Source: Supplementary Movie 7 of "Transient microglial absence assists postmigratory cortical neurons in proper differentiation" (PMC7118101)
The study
The authors film microglia, the resident macrophages of the brain, in the developing mouse cerebral wall, and test what controls their positions there and how they affect young neurons. One candidate is CXCR4, the receptor for the chemokine CXCL12.

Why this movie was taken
It compares microglia in the inner region of the wall (subventricular and intermediate zones) in cultured coronal slices from E14 embryos. Left panel: wild type (WT). Right panel: Cxcr4 knockout (Cxcr4-/-). Microglia are green (CX3CR1-GFP; this reporter also labels perivascular macrophages); the grey background appears to be transmitted light and shows the tissue. Arrowheads mark microglial cell bodies, pink in WT and cyan in the knockout. One image every 5 min for 8 h; the printed clock (h:min) runs from 00:00 to 08:00. Scale bar 50 µm. The tissue edge at the bottom is unlabelled; given the region filmed, it is probably the apical (ventricular) surface.

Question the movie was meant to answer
How do microglia in the inner cerebral wall move over 8 h, and does this differ between slices with and without CXCR4?

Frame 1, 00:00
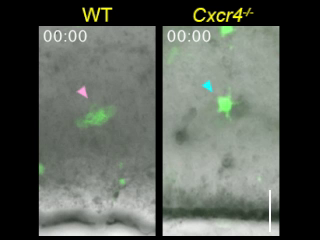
Microglia, yolk-sac-derived macrophages that colonise the brain before most cortical neurons are born, patrol the embryonic wall by extending processes and pulling the soma along behind them. Here they sit among radial glial fibres, intermediate progenitors and migrating young neurons. In other work, the meninges and progenitors of the subventricular/intermediate zone make CXCL12. A microglial cell that senses it through CXCR4, a Gi-coupled receptor, could polarise its actin and move up the gradient, or be held where the ligand is abundant. The knockout asks whether microglia still travel or settle normally without that input. If the deletion is body-wide, changes in neurons or progenitors could also contribute.

At the start, both marked cells lie at similar depth, roughly 120–135 µm from the probable ventricular surface, so they begin from comparable positions. The WT microglia is stretched obliquely over nearly 50 µm, with diffuse CX3CR1-GFP that may partly reflect a soma out of focus. The Cxcr4-/- cell has a compact, bright body with several short processes, and a second GFP-positive cell lies farther from the ventricle. Small GFP-positive spots near the WT ventricular side could be cell fragments or parts of other microglia. Shape in one frame, from one marked cell per genotype, cannot yet reveal motility or direction.

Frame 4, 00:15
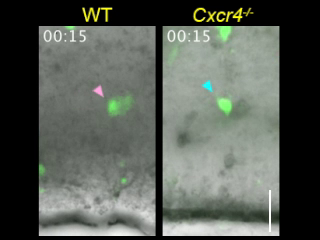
The WT microglia is crawling in a stop-and-go cycle, mostly sideways and slightly away from the ventricle. In the first 5 min its trailing end withdraws and its brightest region shifts nearly 20 µm as the cell rounds up. The body then pauses while a broad protrusion spreads ahead of it by 00:10 and fills out by 00:15. This order suggests actin-driven extension at the front, with actomyosin contraction pulling up the rear. The mainly lateral path does not by itself reveal a CXCL12 gradient.

The Cxcr4-/- soma stays in place but is not inert. Its short processes are remodelled into a longer branch pointing away from the ventricle by 00:10, which has largely withdrawn by 00:15, leaving a teardrop-shaped cell. The second knockout cell tapers several micrometres toward the ventricle. Protrusion therefore does not require CXCR4; this marked cell's extensions simply have not pulled its soma along yet. Fifteen minutes could still be an ordinary pause.

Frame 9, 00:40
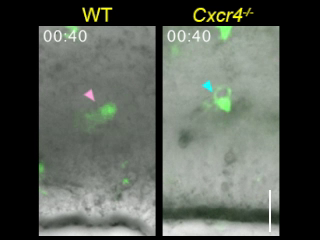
The WT microglia is repolarising rather than travelling. Its soma dithers within about 10 µm while the front is rebuilt elsewhere. The process facing away from the ventricle is lost by 00:20, re-extends by 00:25 and shortens by 00:30, then a broad, faint veil spreads on the opposite side from 00:35. By 00:40 the veil reaches some 40 µm from the soma, mostly sideways and about 20 µm toward the ventricle. Competing actin-rich fronts probably alternate until one wins enough adhesion to pull the soma. This weakens my earlier reading of directed crawling; part of that initial jump may have been cytoplasm shifting within the cell.

The Cxcr4-/- soma stays in place, but its fine processes, sprouting at 00:20, curve into a loop by 00:30 that persists as a ring roughly 20 µm across. The loop is probably wrapping a neighbouring cell, perhaps as a phagocytic cup; a large vacuole or processes overlapping in projection could look the same. The target is unlabelled, so engulfment is unproven. So far neither soma has made much net progress.

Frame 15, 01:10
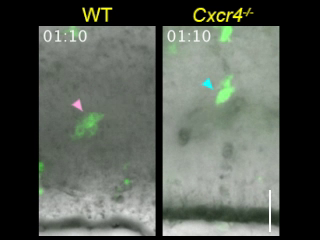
The WT microglia swings its whole body back, mostly sideways and somewhat toward the ventricle. The first veil is drawn in by 00:50. The cell then spreads on the opposite side at 00:55 and rounds up at 01:00. A new veil, sideways and ventricle-ward, appears at 01:05, and by 01:10 the brightest part of the body has advanced some 20 µm into that space, about 12 µm of it toward the ventricle. Actin-driven protrusion followed by actomyosin contraction would explain this sequence, although some of the shift may be cytoplasm flowing forward. The swing carries the cell back past its 00:00 site, so it now lies little more than 10 µm from where it began. The new front contains ring-like loops, so such loops are not peculiar to the knockout.

The Cxcr4-/- loop opens by 00:45, briefly re-forms at 00:55 and is gone by 01:00, which weakens my phagocytic-cup reading and favours transient probing. A process then grows away from the ventricle, and the soma edges about 10 µm that way over the interval, so the knockout cell can shift its soma. The opposite directions are suggestive, but one cell each cannot show a CXCR4 effect.

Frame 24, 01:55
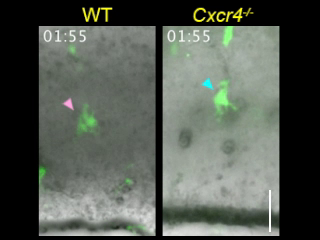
The WT microglia is still searching. It swings back rather than continuing toward the ventricle: by 01:20 its brightest region lies about 25 µm from the 01:10 position, sideways and away from the ventricle. It returns by 01:30, rounds up by 01:40, extends a lobed process toward the ventricle by 01:50 and is roughly triangular at 01:55, with almost no net gain. Its fronts form and collapse within minutes, probably before adhesion stabilises one.

Other WT cells are mobile. One farther from the ventricle advances about 20 µm toward it, and GFP-positive material spreads along the ventricular surface, possibly a macrophage crawling there.

The Cxcr4-/- soma slips back about 8 µm, undoing much of its outward shift; tissue drift explains only 2–3 µm of this. Its outward processes loop, thin and shorten, and by 01:55 two branches reach some 20 µm toward the ventricle. Protrusion can thus switch direction without CXCR4, and the earlier outward shift was not a fixed heading.

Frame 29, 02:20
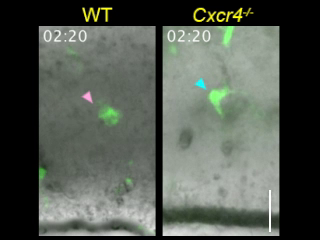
The WT microglia makes a real lateral step after more shuffling, so it remains motile without heading for the ventricle. An outward lobe grows by 02:00 and is gone by 02:05, and at 02:10 the cell has contracted back near its starting place. Between 02:10 and 02:15 it jumps roughly 25 µm sideways and slightly outward, spreading with loop-like margins, then compacts there by 02:20. Actin-based spreading followed by contraction at the new site would fit, although cytoplasm flowing into the new front could contribute. Whether the step holds is the test, since earlier ones reversed.

The Cxcr4-/- soma slides about 8 µm, mostly sideways, while remodelling its arbor: the paired ventricle-ward branches give way to a single tapered process, and the outward lobe withdraws. By 02:20 a very fine process arcs sideways for some 25–30 µm, so long-range probing persists without CXCR4. What it curves around is unlabelled. In this pair, protrusion is shared and the size of soma steps differs, but n is one cell each.

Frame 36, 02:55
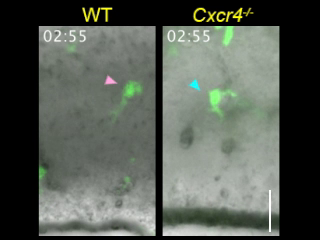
The WT microglia makes its clearest translocation yet, away from the ventricle, by building a long leading process and then pulling its body after it. It first probes the wrong way, with a ring-like lobe toward the ventricle at 02:25 and another sideways at 02:30. By 02:40 two outward processes have formed, and one reaches far ahead by 02:45. Between 02:40 and 02:50 the soma travels roughly 40 µm, and the old site empties, so this is whole-cell movement rather than cytoplasmic sloshing; rear actomyosin contraction probably drives it. At 02:55 a thin process trails back toward the ventricle. It lengthened after the body arrived, so it is more likely a new probe than a passive tail.

The Cxcr4-/- soma stays put. Its sideways process thickens by 02:30, shortens by 02:40 and re-extends as an arch, beside a persistent ventricle-ward process. Protrusion here still fails to become soma traction, but whether missing CXCR4 or local adhesion holds this one cell remains open.

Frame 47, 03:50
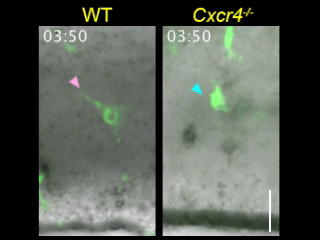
The WT microglia is now relocating its whole body repeatedly, changing heading each time. The fine process I called a new probe at 02:55 proves to be the path taken: by 03:05 the soma has moved roughly 45–50 µm along that line toward the ventricle, undoing the outward trip. A veil ahead of it then collapses, and the cell compacts by 03:20. By 03:30 it has moved about 30 µm sideways and outward behind a new veil, yet by 03:50 the body is back, with a thin process pointing to the site it left. Alternating protrusion and rear contraction fits this, without a sustained gradient-guided heading. Its ring-shaped body could enclose a vacuole or neighbouring cell; the contents are unlabelled.

The Cxcr4-/- soma stays within a few micrometres. Its sideways process lengthens until 03:15, then is gone by 03:20, leaving short protrusions. The second knockout cell sends out a branched process of about 30 µm by 03:40, then partly withdraws it. Without CXCR4, probing persists, but this marked cell still does not travel.

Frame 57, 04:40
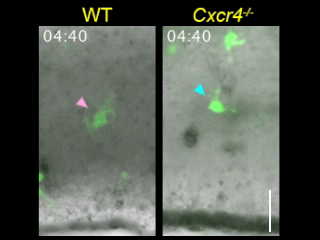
The WT microglia keeps shuttling over familiar ground, covering a long path for little gain. The thin process left pointing at its old site becomes a leading edge: its tip swells by 04:00, and the soma shifts about 25 µm that way by 04:05. It then reverses roughly 35 µm, spreads with branched fronts at 04:15, and drops about 30 µm toward the ventricle by 04:25, trailing a process that is soon withdrawn. Net displacement is only some 10–15 µm, so motility is high but direction does not persist.

The ring disappears while the cell is away and re-forms on its return, at nearly the same place. That weakens a vacuole carried by the cell and favours repeated wrapping of a stationary, unlabelled neighbour, though chance is possible.

The Cxcr4-/- soma compacts as its outer end narrows into fine processes; its small ventricle-ward shift is largely this reshaping. The second knockout cell rounds up, drawing its bulk modestly toward the ventricle, so immobility is probably not absolute without CXCR4.

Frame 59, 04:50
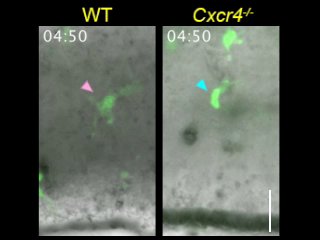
The WT microglia reverses again, stepping outward and then branching out to probe. A faint outward process was already present at 04:40, and by 04:45 the soma has moved nearly 20 µm that way, consistent with protrusion first and rear contraction after. It then pauses: a narrow outward process is gone by 04:50, replaced by a broad one reaching some 40 µm sideways and outward, while a fine process extends toward the ventricle. Extending several arms while the soma rests probably lets it sample several directions before the next step.

The Cxcr4-/- cell polarises more clearly than before. It loses its sideways process at the ventricular side, and its outward process lengthens, thickens and bends sideways, while the compact soma stretches into a crescent. Its bulk shifts about 10 µm outward, but some of this is tissue drift and most of the rest is elongation. Without CXCR4 it can still form a dominant front; whether its rear will follow is unresolved.

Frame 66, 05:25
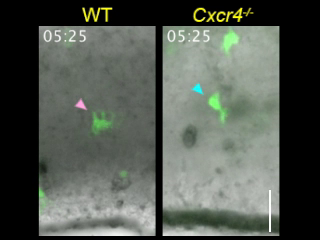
The WT microglia takes another step toward the ventricle, along the fine process it sent out at 04:50 rather than its broad outward arm. That arm is largely withdrawn by 04:55. By 05:00 two branches reach ventricle-ward and sideways as the soma follows, and by 05:10 its bulk has dropped some 20–25 µm. Process size therefore did not predict the step; which arm gains traction probably matters more. The cell then pulls in opposite directions, stretching into a spindle over 60 µm long at 05:20, but neither end wins. Within 5 min it recoils to nearly the same place with short outward prongs, probably by actomyosin contraction after the tips let go.

The Cxcr4-/- rear did not follow its dominant front. The outward process thickens until 05:00, then collapses, and the cell rounds up by 05:15. After a brief outward sprout, a stout process points toward the ventricle at 05:25. The soma ends within about 5 µm of its start, so polarity switches without CXCR4 while this cell still fails to travel.

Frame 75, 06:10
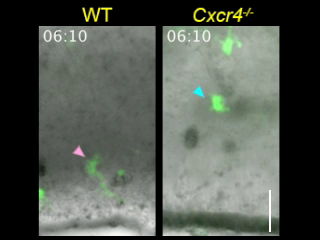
The WT microglia makes its longest directed run so far, carrying its soma about 50 µm toward the ventricle. A slender process reaches roughly 40 µm ahead by 05:30 and over 60 µm by 05:40, while the soma compacts but stays behind. In the next 5 min the soma jumps about 35 µm and leaves its old site empty, so reach and haul are separate phases: probably actin-driven extension and adhesion, then rear contraction. The soma does not follow the 05:40 tip to its end. By 05:45 that tip is gone and the front bends to the other side, where faint GFP-positive patches at 05:35 may have been a second branch or another cell. The new process probes close to the ventricular surface, and by 06:10 it thickens as the soma edges onward. An outward process at 06:00 has largely shortened again, so for now the heading holds, without identifying the cue.

The Cxcr4-/- cell also extends toward the ventricle, by up to about 30 µm at 05:30, but reverses the outcome: it withdraws the process by 06:00 and compacts within a few micrometres of its start. Its reach is shorter, so failed traction and insufficient extension remain possible causes.

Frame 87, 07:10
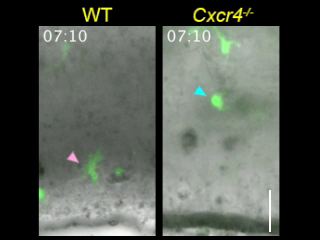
The WT microglia ends its ventricle-ward run and goes back to local probing, so the heading I said "holds" at 06:10 does not. Its leading process still reaches about 45 µm at 06:20, then shortens and thickens by 06:30. By 06:40 its end is a swollen bulb joined to the soma by at most a thin, barely visible neck. By 06:55 the arm is one continuous process again, reaching about 35 µm, so the bulb was probably a bead of cytoplasm in an arm still being remodelled rather than the end of a withdrawal. The soma edges about 10 µm toward the ventricle by 06:50, then gives most of that back. At 07:00 a slender ventricle-ward process and a sideways loop have replaced the stout arm; by 07:10 these have mostly withdrawn and an outward protrusion has grown. Still, the ground gained before 06:10 is kept.

The Cxcr4-/- microglia cycles through short prongs, a crescent with two horns at 07:00, and a nearly smooth, rounded body at 07:10, shifting only a few micrometres. WT pausing now too shows that a stationary soma over one hour is not specific to the knockout; the contrast lies in the intermittent long steps.

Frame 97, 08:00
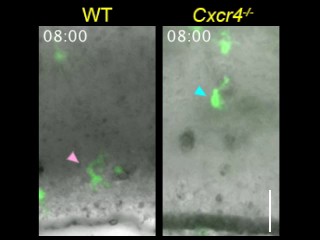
The WT microglia stays in its new territory near the ventricle and resumes multidirectional probing. An outward arm bends by 07:20. Several branches spread from both ends by 07:45, and by 08:00 the cell is a curved body with a forked ventricle-ward end. Its brightest region shifts only some 10–15 µm, partly because the cell reshapes.

The Cxcr4-/- microglia also re-arms quickly. From a rounded body it extends two ventricle-ward processes by 07:45; both are gone by 07:55, when an outward process of roughly 20–25 µm, absent at 07:50, has formed within 5 min. It does not carry the soma along.

Over 8 h, the WT cell has covered a long, winding path and ended about 70 µm closer to the probable ventricular surface. The marked knockout soma ends about 13 µm from its start, mostly sideways. The second knockout cell, however, has advanced roughly 20 µm toward the ventricle, slowly and with some help from tissue drift, so soma movement is not abolished. The pair fits a role for CXCR4 in converting protrusion into long soma steps, rather than in protrusion itself. One marked cell each cannot establish this, distinguish guidance from motility, or exclude differences in the surrounding tissue.

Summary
Microglia explore the embryonic wall by protruding in several directions, then sometimes hauling the soma after one arm, probably through actin-driven extension, adhesion and actomyosin contraction at the rear. The WT cell mostly alternated fronts and reversed until about 02:40. It then moved its whole body about 40 µm outward by 02:50, returned by 03:05 and kept shuttling for small net gains. From 05:30 a long process reached toward the probable ventricular surface, and the soma followed by about 50 µm by 06:10, some 35 µm of it in one 5-min interval (05:40–05:45). The cell then probed locally and kept that ground, finishing about 70 µm closer to the surface. The marked Cxcr4-/- cell never stopped remodelling: it made loops (00:30), long fine processes (02:20), a dominant outward front (05:00) and a new process within 5 min (by 07:55). Its soma never moved more than about 10 µm in 5 min and ended about 13 µm from its start, mostly sideways. It lies about 20 µm farther from the tissue edge, largely because that edge itself receded. The second knockout cell crept roughly 20 µm toward the ventricle. Protrusion thus continued without CXCR4, while long soma steps were not seen.

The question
The WT microglia moves intermittently, combining reversible steps of 20–50 µm with one sustained ventricle-ward run, whereas the marked Cxcr4-/- microglia extends and retracts processes with only small soma shifts. Comparing 00:00 with 08:00 shows the difference in net position; 02:40–03:05 and 05:30–06:10 show the steps the knockout lacks. The movie answers the question partly. It describes both behaviours clearly, but with one marked cell per genotype it cannot show that CXCR4 loss causes the difference. Individual cells overlap: of three WT inner microglia in Supplementary Movie 5, one ended only about 20 µm from its start after 8 h, like the second knockout cell here, while the other two ended about 40–55 µm closer to the ventricle. In the cortical plate (Supplementary Movie 6), the marked knockout cell likewise stayed within about 20 µm of its start while a WT cell travelled some 80 µm to the meninges. A review by this field reports reduced migration of Cxcr4-/- microglia at E14, with Cxcl12 expressed in the meninges and SVZ [PMC8732885]. This movie does not itself identify CXCL12 as a guidance cue or separate microglial from tissue effects.

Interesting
First, reach and haul separate, and reach does not fix the route: the WT cell stepped along a fine process rather than its broad arm (04:50–05:10), in the long run its 05:40 tip was abandoned for a front on the other side by 05:45, and the knockout's dominant front collapsed (05:00–05:15). Adhesion may decide which arm pulls. I am confident of the sequence, not the mechanism; image F-actin and myosin with integrin or myosin inhibitors, and delete Cxcr4 only in microglia.

Second, the WT body formed a ring (03:50) that vanished when the cell left and re-formed at nearly the same place by 04:25, with another close by at 04:55. It may be re-inspecting one neighbour, although transmitted light shows no distinct cell there between visits. Confidence is low; label progenitors, neurons and dying cells, and image in three dimensions.

Third, the WT cell switched from shuttling to a ventricle-ward run and then stayed near a GFP-positive body beside a dark profile. Both were there from the start, but the profile rounded up by about 05:10, shortly before the run. A local cue, possibly a dying cell, or chance could explain this. Confidence is low; track many cells with a death marker and place local CXCL12 sources, with and without a CXCR4 blocker.

